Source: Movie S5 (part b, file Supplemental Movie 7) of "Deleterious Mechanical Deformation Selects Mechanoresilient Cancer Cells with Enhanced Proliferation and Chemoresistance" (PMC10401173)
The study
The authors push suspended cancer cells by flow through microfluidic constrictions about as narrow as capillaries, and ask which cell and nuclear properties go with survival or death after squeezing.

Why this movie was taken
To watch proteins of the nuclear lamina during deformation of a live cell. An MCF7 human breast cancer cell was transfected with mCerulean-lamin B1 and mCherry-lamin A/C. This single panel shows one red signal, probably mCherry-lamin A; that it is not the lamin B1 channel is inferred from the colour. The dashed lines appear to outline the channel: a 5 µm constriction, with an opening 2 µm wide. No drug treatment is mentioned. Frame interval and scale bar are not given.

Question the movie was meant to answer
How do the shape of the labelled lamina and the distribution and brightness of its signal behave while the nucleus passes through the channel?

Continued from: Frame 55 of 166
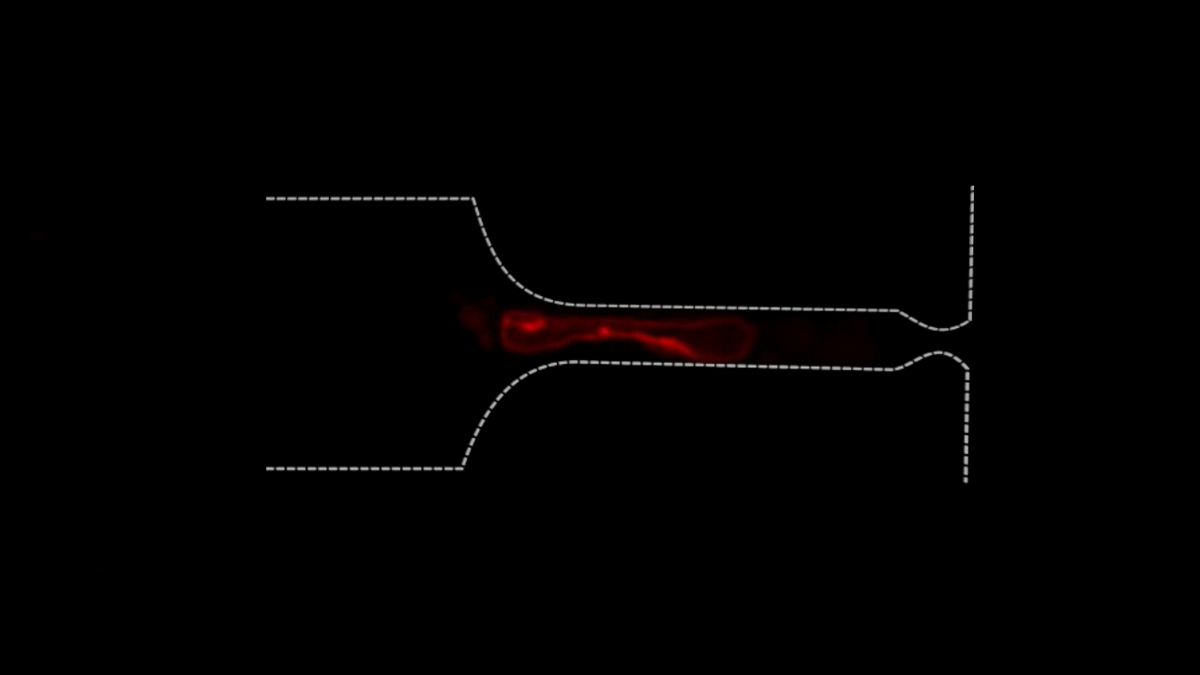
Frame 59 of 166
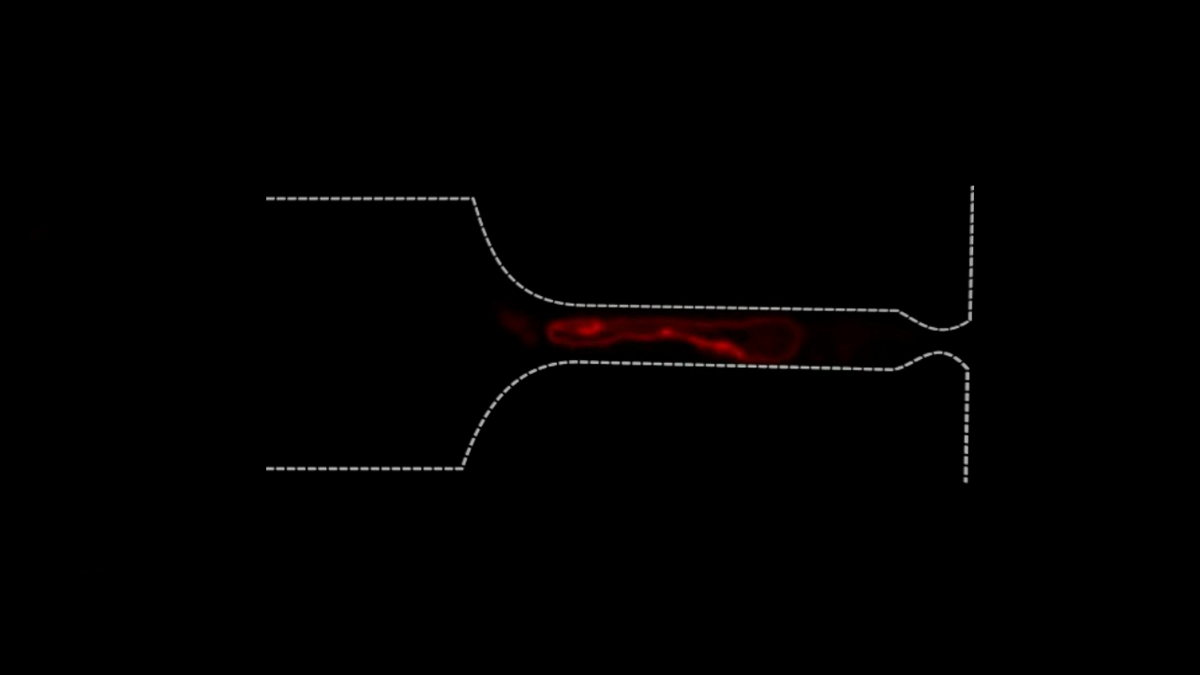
The rear lobe is being squeezed through the last of the funnel, redistributing shape along the nucleus without lengthening it. Tip and rear advance equally, so length stays constant, yet the lobe narrows by about a quarter, mostly in the first step, to just over half the channel's width. The inner lamin spot outruns both ends: the lobe side lengthens by about 15%, nearly all behind the hooked fold, while the front shortens by about 10%. Because the front does not visibly widen, contents pushed forward may be bulging out of plane; sliding folds could give the same pattern.

The surge continues for about two steps, then roughly halves, though the lobe is already thin. Channel friction or flow pressure may therefore now set the pace.

The rim stays continuous and the folds bright, so local stretch leaves no clear lamin gap or dilution. Trailing material still follows the rear, which favours attached cytoplasm.

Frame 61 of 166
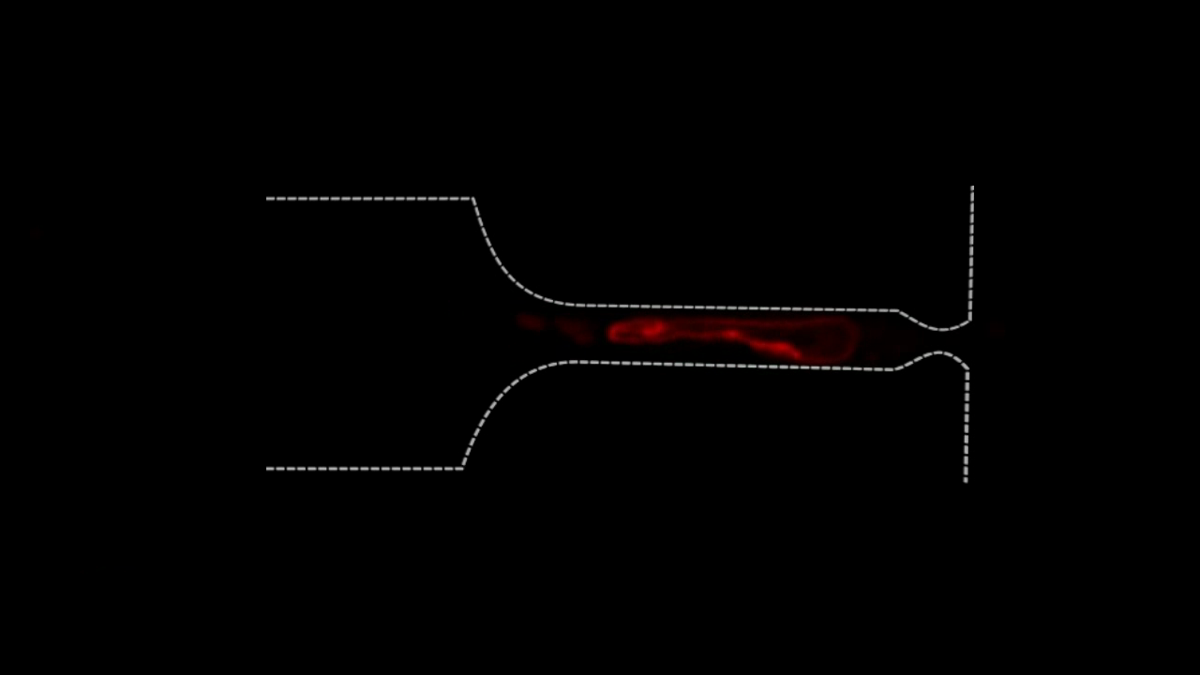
The nucleus has cleared the funnel and now lies wholly in the straight channel. It first moves at about the pace of the earlier surge, then advances about three times as far in the next step as its rear passes the entrance. This weakens the last note's suggestion that channel friction or pressure alone set the pace: resistance at the funnel, from the lobe or the unseen cytoplasm around it, probably still mattered, though a rise in flow could also speed it up.

Rather than stretching, the nucleus shortens by about 2%. The inner lamin spot again outruns both ends, so the rear part lengthens by about 5% and the lobe narrows slightly, while the front shortens by about 7%, mostly along the oblique bright fold. Resistance from cytoplasm crowding toward the 2 µm opening may compress the front, although fold sliding or slight elastic recoil would look similar.

The rim stays continuous and the folds bright. Trailing material now forms two separate patches, the nearer one almost keeping pace, so it could be cytoplasm drawn into a tail or small lamin-containing fragments.

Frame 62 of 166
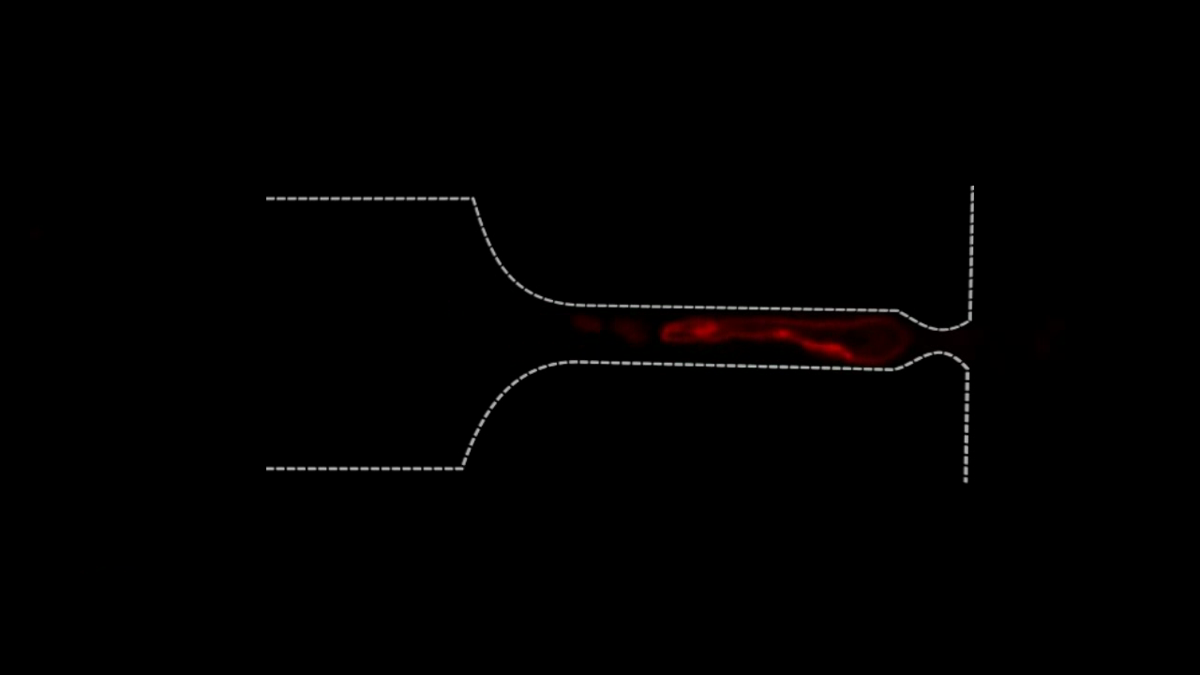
The nucleus is now being carried down the straight channel as an almost rigid plug, because its shape already fits. It moves about a fifth of its own length in one step, while the rear edge, hooked fold, inner spot and tip all shift by nearly the same amount, and total length stays within about 1%. With the funnel behind it, resistance is probably mostly wall drag and fluid friction, so flow translates the nucleus rather than straining it.

The front stops shortening but does not spring back, which gives no support to the last note's elastic recoil or steadily rising compression. The tip has just reached the taper of the 2 µm opening and its rim is not yet clearly pinched. Faint material lies in and beyond that opening and moves forward, so cytoplasm with tagged lamin is probably leaving ahead of the nucleus.

The rim stays continuous and the folds bright, so envelope slack probably remains for the tighter squeeze. Both trailing patches keep pace, consistent with material attached to or carried with the cell.

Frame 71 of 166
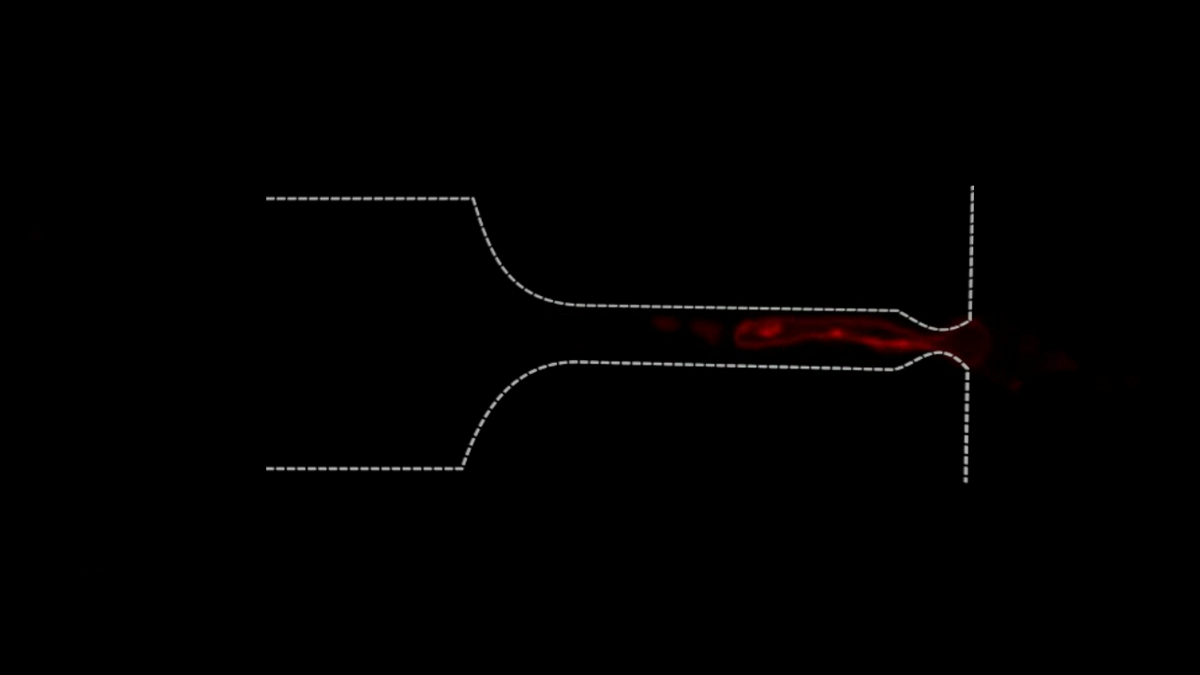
The nucleus is threading its front through the 2 µm opening, where strain concentrates again. It slows sharply to a creep as its tip wedges into the throat, then moves about twice as fast once the tip emerges and swells into a rounded bulb roughly twice the throat's width, with the waist still held.

Overall length grows only about 3%, but the inner lamin spot now lags both ends: the front lengthens by about a fifth, while the rear part shortens by roughly 15% and its lobe widens. That paired change fits real compression behind the throat, not only fold sliding, so the "rigid plug" of the last note held only until the tip met the taper.

The oblique fold straightens into the waist yet stays bright. The bulb is dim, with no crisp rim, so it could be locally diluted lamina, a lamin-poor bleb or out-of-focus nucleus; rupture is not shown. Faint patches spread beyond the exit, probably cytoplasm, though escaped nuclear lamin is possible.

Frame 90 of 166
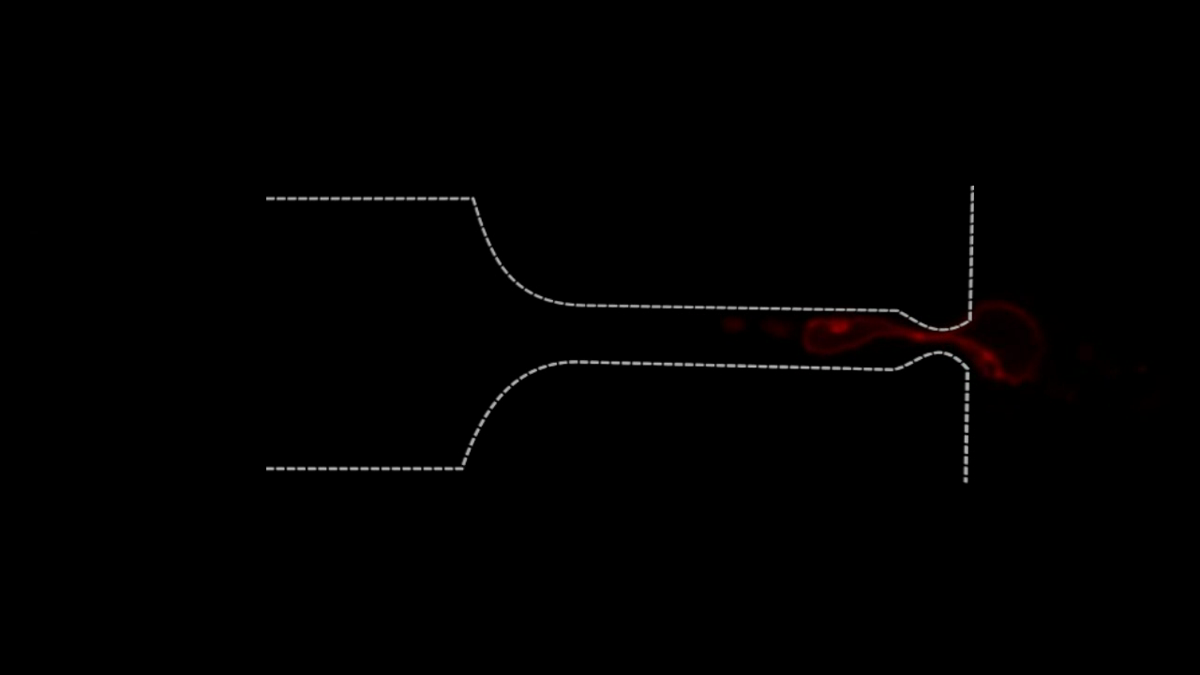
The nucleus is emptying its front half through the throat into an expanding bulb, becoming a two-lobed body joined by a thin neck. The bulb widens by more than half, yet overall length falls by about 6%, mostly early, before advance slows. The inner lamin spot outruns both ends as it nears the throat: the front shortens by about a fifth, while the rear part regains roughly 15%. This reverses the compression in the last note. Chromatin and nucleoplasm are probably pressed forward and swell where wall confinement ends, though fold sliding may contribute.

In the neck, opposing rims merge into one bright band, fitting gathered or overlapping lamina. The bulb now has a thin rim, making the last note's lamin-poor bleb less likely. That rim is dimmer than the neck and the bright fold along the bulb's lower side, so lamina may be unfolding or thinning there, though focus could contribute. No clear break shows.

The rear patches keep pace with the rear lobe; those beyond the exit drift ahead and fade, their identity unresolved.

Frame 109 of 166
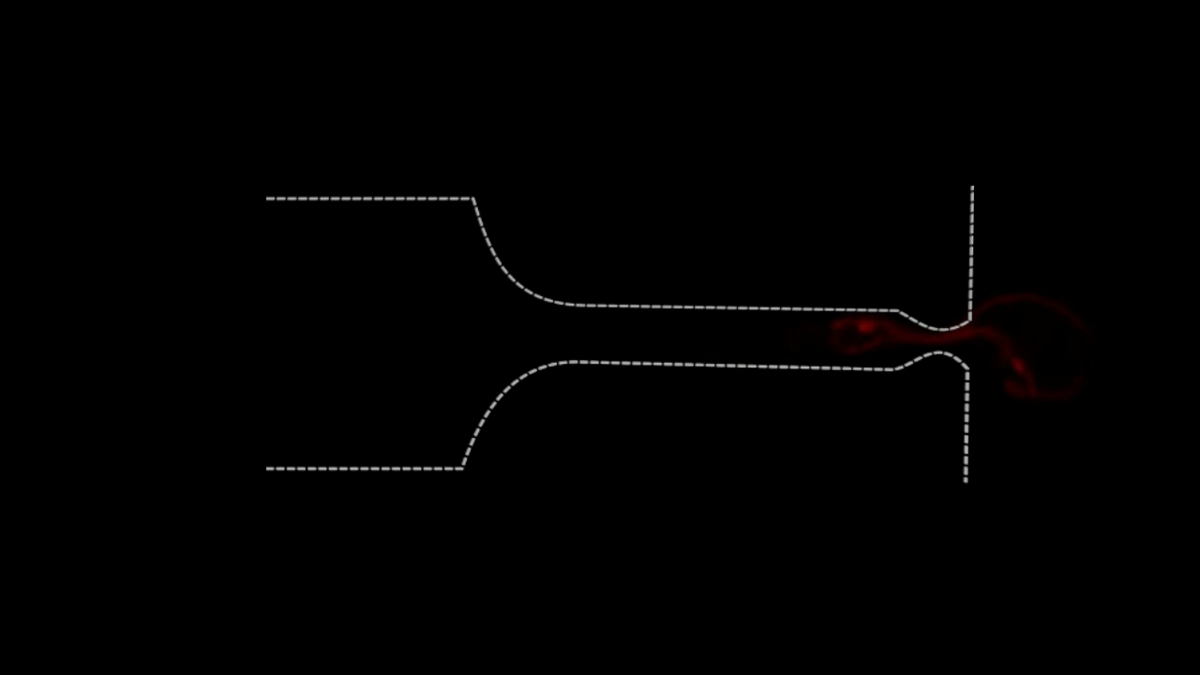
The nucleus inflates its front outside the channel until the lamina opens at the bulb's leading edge. The tip runs ahead of the rear, total length grows by roughly 5%, and the bulb's outlined area about doubles. The portion upstream of the throat shortens by only about a fifth, so transferred contents alone may not fill the bulb; it may also flatten, take up fluid or open more into focus.

The leading rim, already the thinnest part, fades over about ten frames and by about frame 101 cannot be told from the bulb's interior, while the arcs on either side stay visible with free ends. The lamin B1 recording of what appears to be the same nucleus opens at the same place and time as its neighbouring rim stays bright, so bleaching cannot explain the gap. At the channel's stated 5 µm width it spans roughly 3-4 µm. Tip advance then falls to about a third, as if pressure were released. In other cells, rapid pulling into a pipette dilutes both lamins at the leading tip, often with rupture (PMC8928808). This favours a lamina break here; local tilt is less likely, and membrane rupture or escape of contents is not shown.

The upper arc fades no more than the neck, so thinning is local to the front. The lower flank beside the bright fold stays indented, its end curling into a small loop. Shortly before the gap, the trailing patches disperse to a haze within about three frames and those beyond the exit blur, perhaps because the surrounding cell opened; that is a guess.

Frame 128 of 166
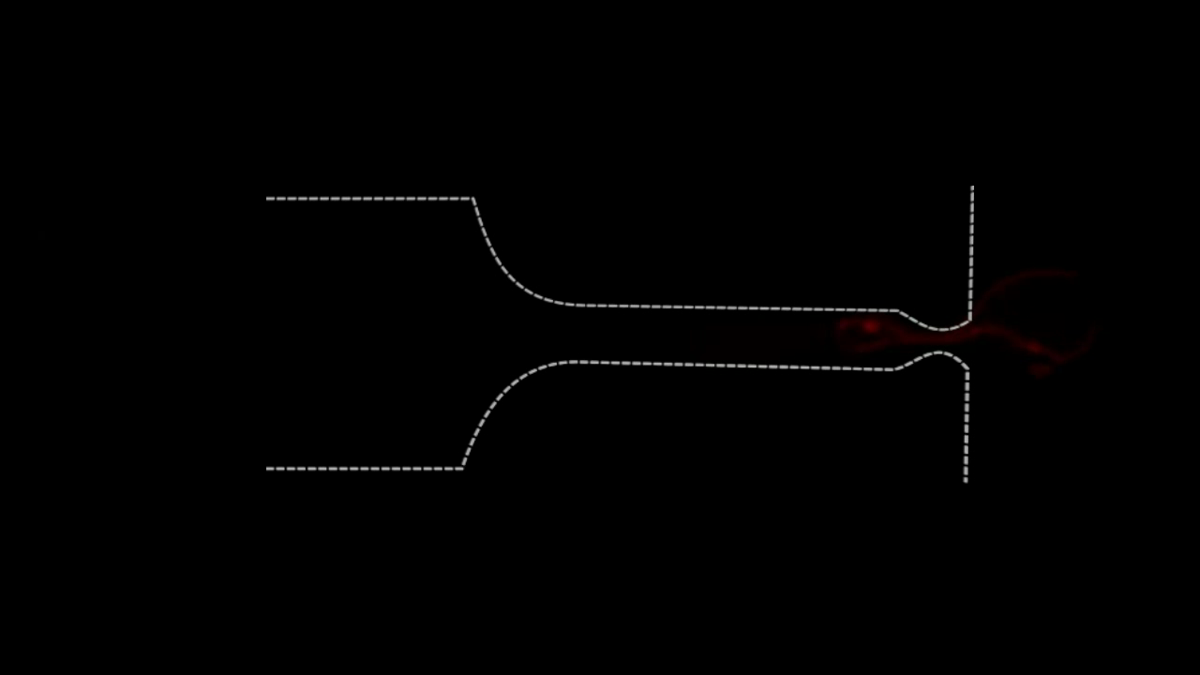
The nucleus has almost stopped draining through the throat, and its opened front lobe now swings sideways on the neck. The rear lobe creeps forward only slightly and total length changes little. After a quiet start, the whole front lobe pivots quickly, mostly within about four frames: its upper rim rises while the bright lower fold turns roughly 25-30° toward the channel axis, then settles partway back. Both flanks move the same way and the lobe's height stays similar, so this is mainly rotation, not inflation. So sudden a swing suggests a push from flow in the exit chamber or a shift of unseen cytoplasm, with the neck acting as a flexible hinge.

The neck stays bright and continuous through this bending. The lower fold persists, but its end loop now looks like a separate spot, perhaps because the fold tilted out of focus. The gap at the leading edge persists and turns with the lobe: the upper arc and the lower end remain sharp up to free ends, which drift somewhat further apart. The lamin B1 recording shows the same two free ends, so a lasting break in the lamina fits better than tilt. The faint interior signal fades until it is almost gone, fitting loss or dilution of the nucleoplasmic lamin pool through the gap, though bleaching adds to it; without a nuclear-content marker, rupture of the membrane cannot be shown.

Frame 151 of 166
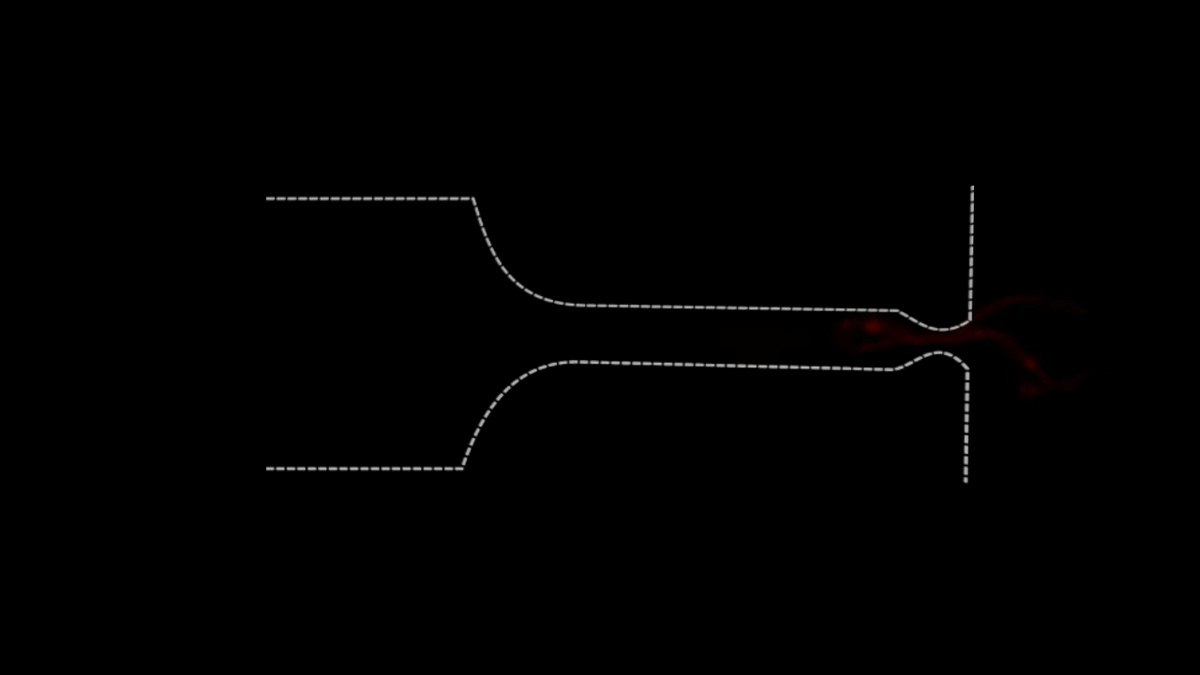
The nucleus has stopped draining, and its freed lobe is swinging back on the neck. The rear lobe and its bright fold barely move, so the shape change is confined to the part beyond the throat. There the upper rim and lower fold both sink, unevenly: slowly at first, then faster in one or two short spells around frames 133-141, before coming to rest by about frame 146, with the fold tilted about 15-20° further from the channel axis. The height between them changes little, so this is mainly rotation rather than deflation. An elastic neck recoiling alone should slow smoothly, so changing exit flow or unseen cytoplasm probably also acts, although uneven frame spacing may exaggerate the steps.

The neck remains a continuous band. The fold's end spot turns with the lobe, so it is probably attached to the envelope. The gap at the leading edge does not close: the upper arc flattens and the lower free end now turns outward instead of curving in, like the slack edges of an opened shell. The lamin B1 recording shows the same shapes. Signal fades even in the stationary rear while lamin B1 stays nearly constant, which favours bleaching of this label over new lamina dilution. Whether the nuclear membrane is open too remains unresolved.

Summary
The nucleus is usually a cell's largest, stiffest body, and its lamina, together with chromatin, resists deformation. Here flow pushes it through two constrictions (times are frame numbers; no interval is given, and every fifth step is larger, so speeds are approximate). At frame 1 it is kidney-shaped, folded and about twice the channel's width. Its front yields first, lengthening the nucleus by about a quarter by frame 11. Slow creep follows, fitting viscoelastic behaviour, as the wide rear lobe narrows at the funnel. After a near pause (41-53) it surges; by frame 55 it is over a third longer than at the start. It clears the funnel by frame 61 and travels as a fitted plug at frame 62. At the 2 µm opening the tip wedges, the rear is compressed, and a bulb emerges by frame 71. The bulb expands until its leading lamina opens (about 97-101); expansion then slows. Drainage nearly stops, and the opened lobe swings out and back on a thin neck (115-146). The nucleus still straddles the opening at the last frame, 166.

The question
The movie largely answers this. Shape is clear: a folded kidney (frame 1) becomes a dumbbell (11), a rod (55) and a two-lobed body (71 onward). Lamin stays concentrated in the rim and bright folds, which reorient along the axis (11-55), then gather into a neck band at the throat (90-151). The rim is continuous through the straight channel. Beyond the throat its leading part thins, and from about frame 101 a gap of roughly 3-4 µm separates two free ends and never closes. The paper's lamin B1 movie, apparently of the same nucleus, shows the same gap while its neighbouring rim stays bright, so the gap is not bleaching. The overall fading here, by contrast, is absent from lamin B1 and is probably bleaching. The diffuse interior signal, absent from lamin B1, supports lamin A as the marker. Membrane rupture and full exit are not shown.

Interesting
1. Bright envelope folds persist through large strain and carry both lamins. They may store slack envelope, but here they mostly realign, while the lobe's unfolded leading face is where the lamina opens. Persistence: fairly sure; role: unsure. Test: 3D imaging with a nuclear membrane marker, comparing smooth and folded nuclei.

2. The lamina opens after the tip leaves the throat, while the unconfined bulb is expanding, not inside the constriction. In other cells, fast pulling into a pipette dilutes both lamins at the leading tip and favours rupture (PMC8928808). Lamina gap: fairly sure; membrane rupture: unsure. Test: add NLS-GFP to detect leakage and cGAS to mark exposed DNA, and vary the flow rate.

3. Faint signal outside the nucleus precedes it from frame 1 and later trails it. It lacks lamin B1, so it is probably cytoplasmic tagged lamin A rather than lamina fragments. At about 90-93 the patches disperse on both sides, and the lamin B1 signal rises by about half between frames 86 and 94, just before the gap. The plasma membrane may have opened first; another of the paper's movies shows a cell rupturing at a constriction. Cytoplasmic origin: moderate confidence; cell rupture: low. Test: co-image a cytoplasmic dye and a membrane-impermeant dye during transit.

